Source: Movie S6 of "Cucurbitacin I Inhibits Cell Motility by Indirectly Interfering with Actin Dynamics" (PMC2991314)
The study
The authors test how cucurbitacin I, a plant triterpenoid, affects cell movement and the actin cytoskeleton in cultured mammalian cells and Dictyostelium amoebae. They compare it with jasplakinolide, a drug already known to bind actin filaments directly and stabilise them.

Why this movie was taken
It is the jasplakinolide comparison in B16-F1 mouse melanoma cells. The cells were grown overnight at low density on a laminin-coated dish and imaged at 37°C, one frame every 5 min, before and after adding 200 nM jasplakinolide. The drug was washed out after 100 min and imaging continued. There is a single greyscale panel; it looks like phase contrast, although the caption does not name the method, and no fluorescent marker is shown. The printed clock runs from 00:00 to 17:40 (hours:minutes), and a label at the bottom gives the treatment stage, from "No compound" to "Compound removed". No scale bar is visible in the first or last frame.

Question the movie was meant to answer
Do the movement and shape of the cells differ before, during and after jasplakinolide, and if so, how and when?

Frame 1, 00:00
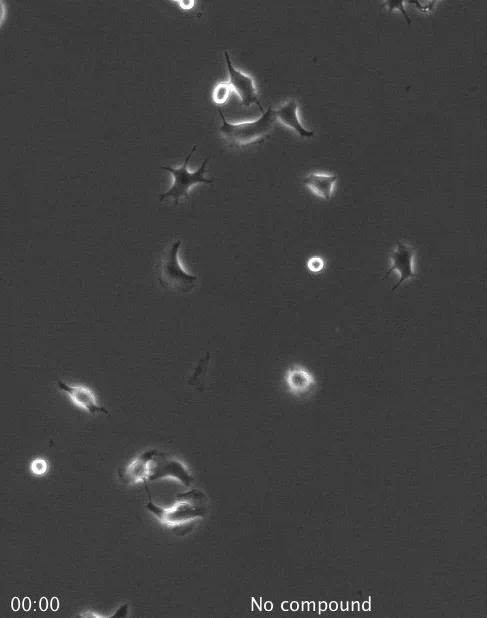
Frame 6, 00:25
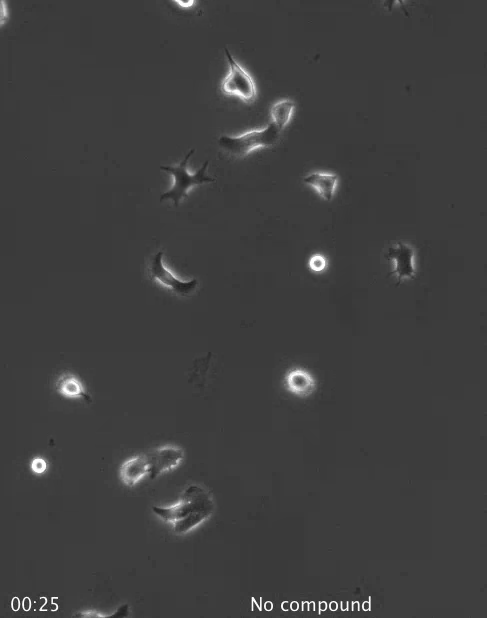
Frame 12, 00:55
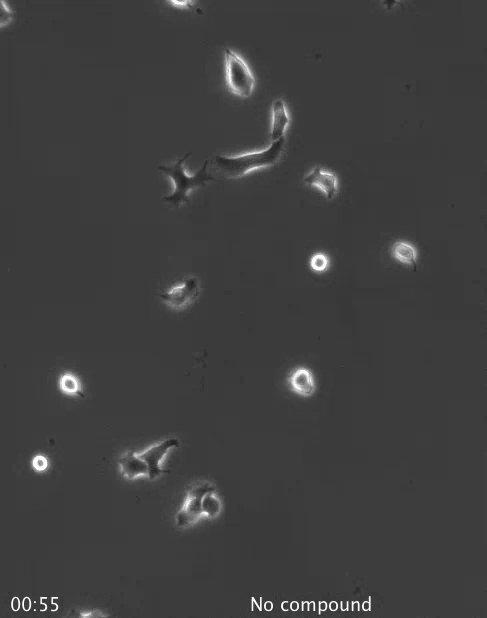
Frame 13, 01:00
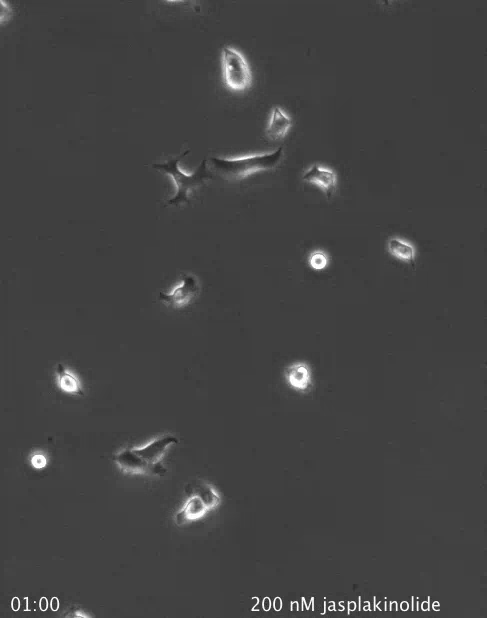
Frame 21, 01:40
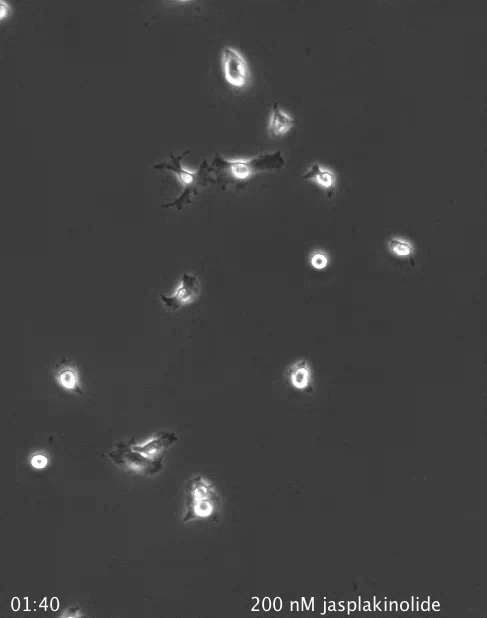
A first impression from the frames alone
Motility burst after washout, then a return to a static triangle like the one before drug. Seen: this cell is a nearly static triangle before drug. After washout it recovers first, rounds up abruptly at 06:20-06:35, re-spreads, crawls, turns and releases tails until about 11:05, then settles into a triangle by about 12:05 and hardly moves to 17:40. Inference: crawling here may be a transient rebound and not simply restored baseline, for example while monomer supply, adhesions and polarity re-equilibrate, or because rounding erased stable adhesions that had held it still. The notes call the end a pause, but it lasts more than five hours and resembles the pre-drug state. One cell and a 55 min baseline cannot exclude ordinary intermittent motility.

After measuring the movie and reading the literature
One recovering cell crawled, then settled again
After an actin-freezing drug was washed out, one melanoma cell that had barely moved beforehand crawled for about five hours in tail-snapping steps and then sat still as a triangle; ordinary stop-and-go crawling is the likelier reading, but there is no long drug-free film to prove it.

A melanoma cell crawls by pushing out a front, gripping the dish and tearing its tail free. Jasplakinolide stops this by freezing actin filaments. The first reader noticed one triangular cell that hardly moved before drug, crawled after washout, then sat still, and wondered whether the crawling was a rebound. The tests that would decide this cannot be run: the paper has no long film of undrugged B16-F1 cells, no mock wash and no adhesion marker, and the baseline is 55 min.

The sequence itself is real, in 1 cell. After removing stage drift it moved 0.6 px in the 55 min before drug, a median of 10.8 and up to 43 px per 55 min while crawling, and about 1 px per 55 min from 12:10 on. Two details qualify it. The early triangle was already reshaping in the last 20 min before drug, so the first and last states are alike but not shown to be the same; even the final one drifts in shape over five hours. And the sudden 'rounding' at 06:20-06:35 is a tail letting go behind an existing front. All four later large steps are also releases, resembling the Discontinuous migration described in untreated H1299 cells.

Evidence on a rebound is divided. Against it: the cell's typical crawl lies within 5 untreated neighbours (2.4-28.5 px per 55 min); one of 7 tracked recovering objects speeds up to the end of the movie; and after cucurbitacin washout, displacement recovers without falling back, with 1 of 12 newly mobile cells later going quiet for about two hours. For it: the cell's fastest hour, 43 px, beats all 5 neighbours; the other 6 of 7 objects, this cell included, are slower late than in their early recovery, although several are merged pairs; and displacement in the cucurbitacin movie ends near twice its baseline (14.3 against 7.3 px). I therefore put ordinary intermittent crawling at about 65% and a rebound at about 17%.

Running for 13.6 h and resting for 6.5 h were measured as persistence times in another cell line without drug, so a five-hour stop needs no special cause. That untreated B16-F1 cells do this is inference.

The source paper reports that cells began to move again about 4 h after removal, with no single-cell history in the passages read; its jasplakinolide figure ends before washout. What is new is a one-cell record of a known kind of behaviour. Whether a cell keeps its tendency to sit or move through collapse was tested on 8 cells and is inconclusive.

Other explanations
1. Transient rebound above baseline: about 17%. For: this cell exceeds its own 55-min baseline and its maximum exceeds 5 of 5 neighbours; 6 of 7 recovering objects slow late; S2 late displacement up to about twice baseline. Against: 1 of 7 accelerates to the end (which could be a later burst); S2 shows no fall (different drug); median speed is within neighbours.
2. Drug rounding erased stable adhesions that had held the cell: about 8%. For: processes retracted in drug. Against: the rounding at 06:20-06:35 follows tail detachment with a front already extended, and the cell was reshaping before drug. Untested without a marker.
3. Late slowing from medium ageing or light damage: about 5%. For: 6 of 7 objects slow. Against: the mid-left cell crawls fast to 17:40.
4. Neighbour contact or local substrate: about 4%. The top group's extension comes near, but the cell was settled by f147 while that tip was distant.
5. Drift or tracking artefact: under 1%.

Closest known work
Nearest: PMC4749554 (opened): H1299 cells, spontaneous Discontinuous migration (lateral protrusion, polarisation, tail retraction; lateral protrusions about 90 degrees to the preceding tail retraction) and spontaneous mode conversion. Same: stepwise motion with tail release and turns (I did not measure turn angles). Differs: no drug washout, no multi-hour stop.
PMC4886529 (opened): MDA-MB-436 cells on ring lanes alternate run and rest, persistence 13.6 h and 6.5 h. Same: multi-hour running and resting. Differs: 1D fibronectin lanes, another line.
PMC3522601 (opened): untreated Schwann cells convert between fast unipolar and slower bipolar and multipolar forms. Differs: half-hour switching, primary cells.
PMC2991314 (source): recovery of movement only.
PMC6611809 (opened): passage search for washout found nothing relevant.
Searches 22-24, 26-29 and 36 (titles and abstracts) showed no burst-then-arrest after jasplakinolide washout. Left as new: only this one-cell record in B16-F1 after jasplakinolide.

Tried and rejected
Phase-correlation drift: replaced by round-cell fiducials. Merged pre-drug groups (top, bottom) gave centroid jumps and were dropped as baselines. Normalised motion energy agrees for this cell (0.31, 0.28 crawling; 0.06, 0.04 settled), but the pre-drug value 0.19 is inflated by early intensity changes (control 0.14). Population rebound-and-fall in S2: not found. Per-cell memory in S2: inconclusive, n = 8. S2 tracks are automatic and fragmented, windows contain 20-34 differing cells and may favour slow ones; pixel sizes in the two movies are not matched. My first draft listed this cell's own 0.6 px among its neighbours and did not count the 6 of 7 late-slowing objects; both are corrected here.

